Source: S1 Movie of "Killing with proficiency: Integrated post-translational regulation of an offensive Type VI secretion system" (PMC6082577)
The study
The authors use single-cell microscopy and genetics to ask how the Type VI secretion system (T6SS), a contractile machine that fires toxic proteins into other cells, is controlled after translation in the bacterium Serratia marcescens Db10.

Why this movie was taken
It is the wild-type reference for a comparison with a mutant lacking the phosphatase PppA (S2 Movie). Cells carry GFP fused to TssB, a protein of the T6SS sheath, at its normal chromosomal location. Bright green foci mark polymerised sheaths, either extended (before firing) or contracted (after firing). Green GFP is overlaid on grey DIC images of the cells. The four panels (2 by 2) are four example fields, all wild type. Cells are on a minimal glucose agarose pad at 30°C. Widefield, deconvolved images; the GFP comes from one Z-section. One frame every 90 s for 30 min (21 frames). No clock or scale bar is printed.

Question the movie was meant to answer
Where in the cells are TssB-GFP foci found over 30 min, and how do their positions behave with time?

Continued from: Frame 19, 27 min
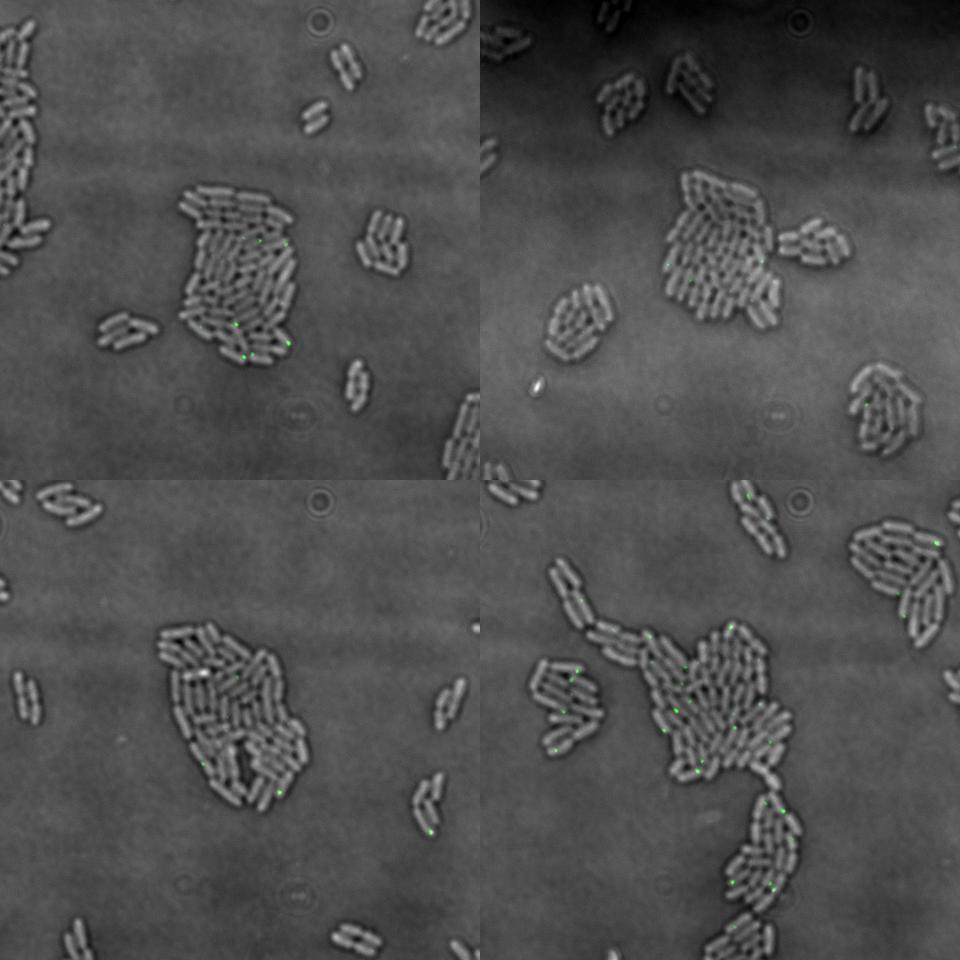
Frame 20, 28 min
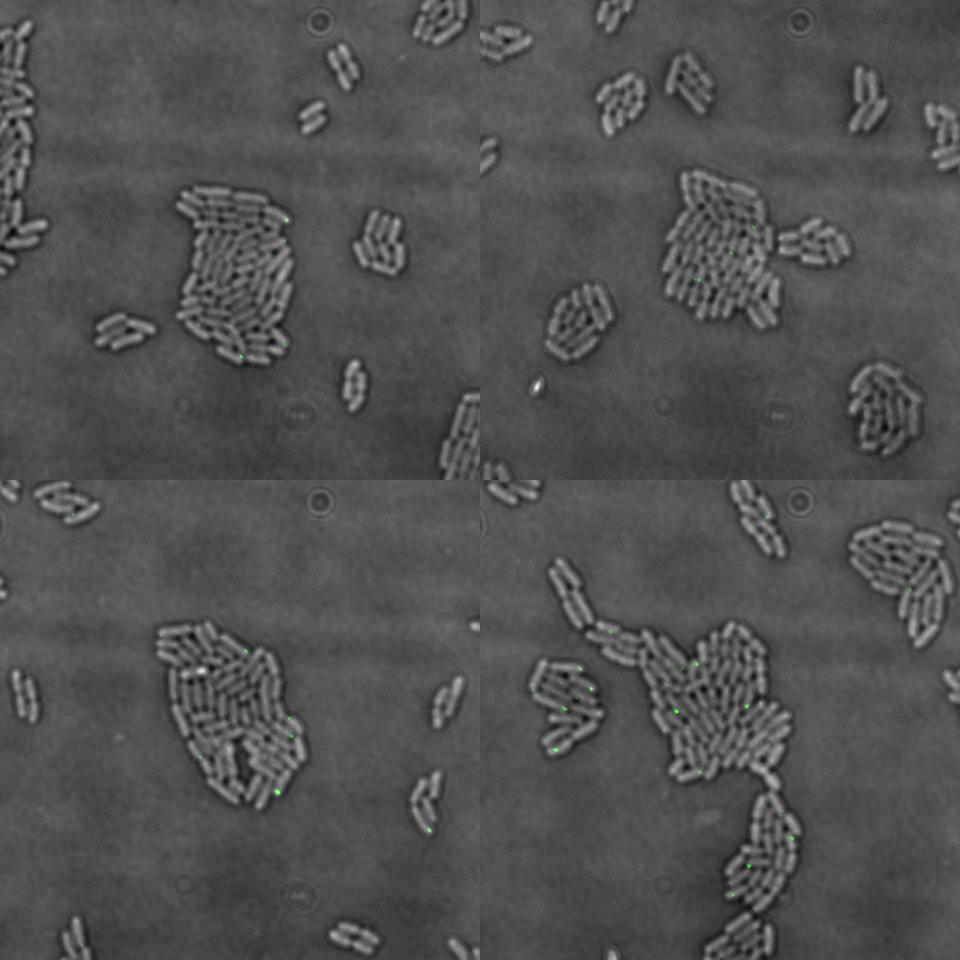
The cells again dismantle and rebuild sheaths side by side with others that hold, and the small cluster beside the chain-linked colony shows both behaviours. Some of its TssB-GFP foci, including one interior and one near its lower tip, stay close to where they were at 27 min, while others appear at different cell edges. In the chain-linked colony one interior focus holds its place, but the one at the outer edge and most others are gone, and a bright focus arises elsewhere in the interior.

In the colony with the gap, the polar focus near the gap persists and becomes about twice as bright, probably from polymerisation or contraction packing; new foci appear along the outer flank and upper edge. The polar focus in the neighbouring small group also persists.

One field drops from about seven clear foci to two in this interval, in its large colony and small groups alike. Such a joint loss is more likely a dip in fluorescence focus or signal than cells switching off together. The most weakly active field replaces its few weak foci with three inside its large colony, one very close to an old site but perhaps in an adjacent cell. Its cells therefore probably remain assembly-competent.

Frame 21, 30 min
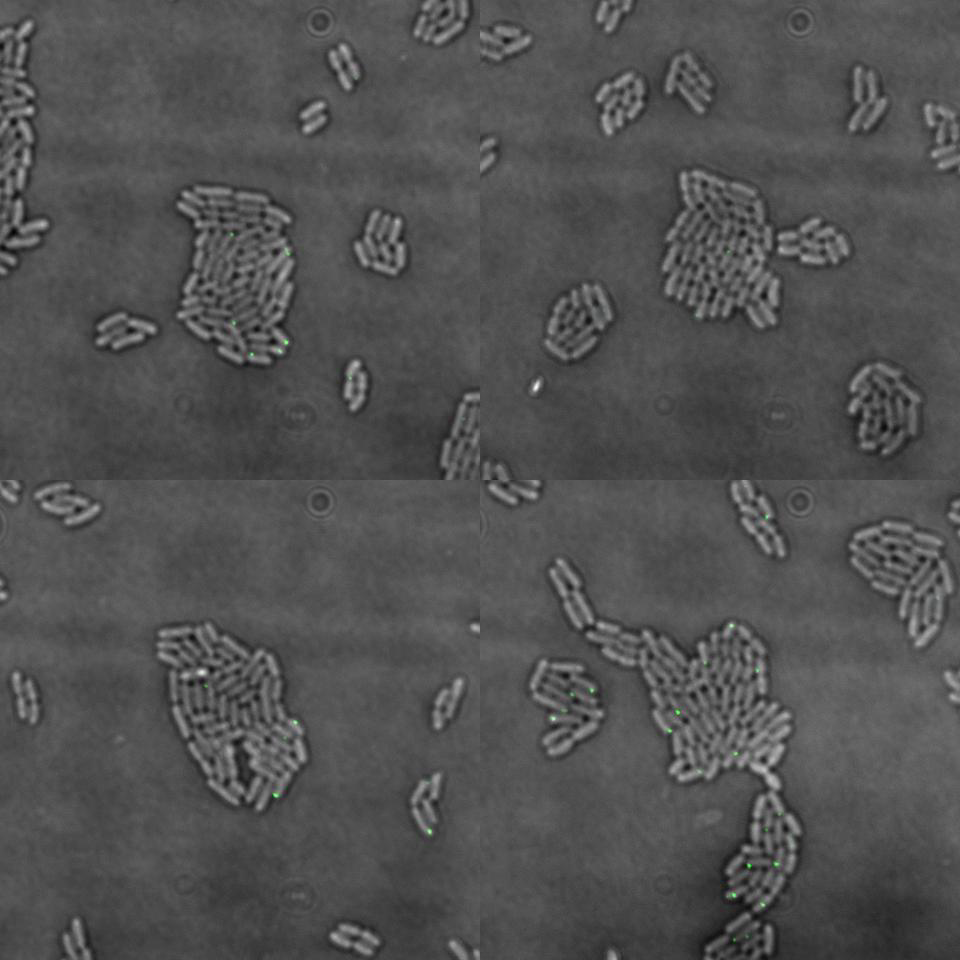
The cells end the movie as they began, building sheaths at new sites while others are lost and a minority hold. In the chain-linked colony, one interior TssB-GFP focus stays put and a weak one near the edge becomes bright in place. A second interior focus disappears, while new foci arise at the top pole, along a flank and near the lower edge. The cluster below the bridging cell shows the same mix, keeping one interior focus and gaining another beside it.

In the small group beside the colony with the gap, a polar focus has now been present from 26 to 30 min. The same pole carried one for the first 9 to 10 min and again at 15 min, so rapid reuse of a favoured site is more likely than one unusually long-lived sheath, though the frames cannot prove it.

The weakly active field falls to about two weak foci, while two other fields gain some. These local gains show continued assembly but not that the label is intact: about 32 foci are visible in all, against about 236 at the start, and bleaching could account for much of that fall. Wild-type sheath positions are therefore mostly mobile, with temporary holding or reuse. Local subunit recycling probably supports this, though firing itself remains unresolved.

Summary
*Serratia* cells polymerise TssB-TssC sheaths around a toxin-loaded tube. From other work, contraction fires the tube and ClpV dismantles the sheath for reuse (PMC4632598); this movie shows only foci appearing and disappearing. At 0 min, many cells in all four fields carried TssB-GFP foci, at poles and along their sides, including cells in isolated pairs. Over the next 30 min most foci vanished or appeared elsewhere between 90 s frames. The cells hardly moved or lengthened, but some divided: all four cells of the isolated double pair constricted. One group's focus was visible only at 15 and 16 min, but a neighbouring group's outer pole was occupied for the first 9 to 10 min, at 15 min, and from 26 to 30 min.

Visible foci fell in every field, from about 236 to 83 by 14 min and 32 by 30 min. A gap opened in one colony between 14 and 15 min where one cell was lost from the layer.

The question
Largely answered. Foci lie at poles, along sides and near cell junctions, with no single location used by all cells (0 min is clearest). Their positions are mostly mobile. In the first half, about 25% of foci had a focus within a quarter of a cell width 90 s later and 10% after 9 min, against about 7% and 4% by chance; a looser match gives 41% after 90 s against 15% by chance. A minority of sites are held or reused. In the *pppA* mutant (S2 Movie) the strict figures are 58% and 35%, against 19% and 15% by chance, so its sheaths keep their places much more. A report on other work likewise describes fixed T6SS orientation without PppA (PMC10618060). The movie cannot separate extended from contracted sheaths, resolve firing, or tell persistence from rapid reuse. A single Z-section and falling signal make some losses uncertain.

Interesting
1. Foci decline in all fields, with summed signal at 30 min about 7% of its start. The mutant movie falls too, to about 22%, and transmitted-light sharpness changes little. A shared cause such as bleaching is therefore likely (moderate confidence), but light stress, fluorescence focus drift or less assembly remain possible, and the faster wild-type fall is unexplained. Compare fresh fields at 30 min with imaged ones, vary exposure and take Z-stacks.

2. Some sites recur. The small group's outer pole above is the best case; the isolated double pair's outer pole and junction were each held for several minutes and the junction was reused later. A retained membrane complex could seed new sheaths there (moderate confidence). Co-image TssB with a labelled TssJLM component at shorter intervals, and compare recurrence with randomised positions.

3. The colony gap appears where one long cell sat, with its side neighbours almost unmoved and the cells above reoriented. Lysis or expulsion from the layer fits better than neighbours being pushed apart (moderate confidence); which of the two is unknown. Three-dimensional imaging with a lysis dye, in wild type and a T6SS-inactive mutant, would distinguish them.

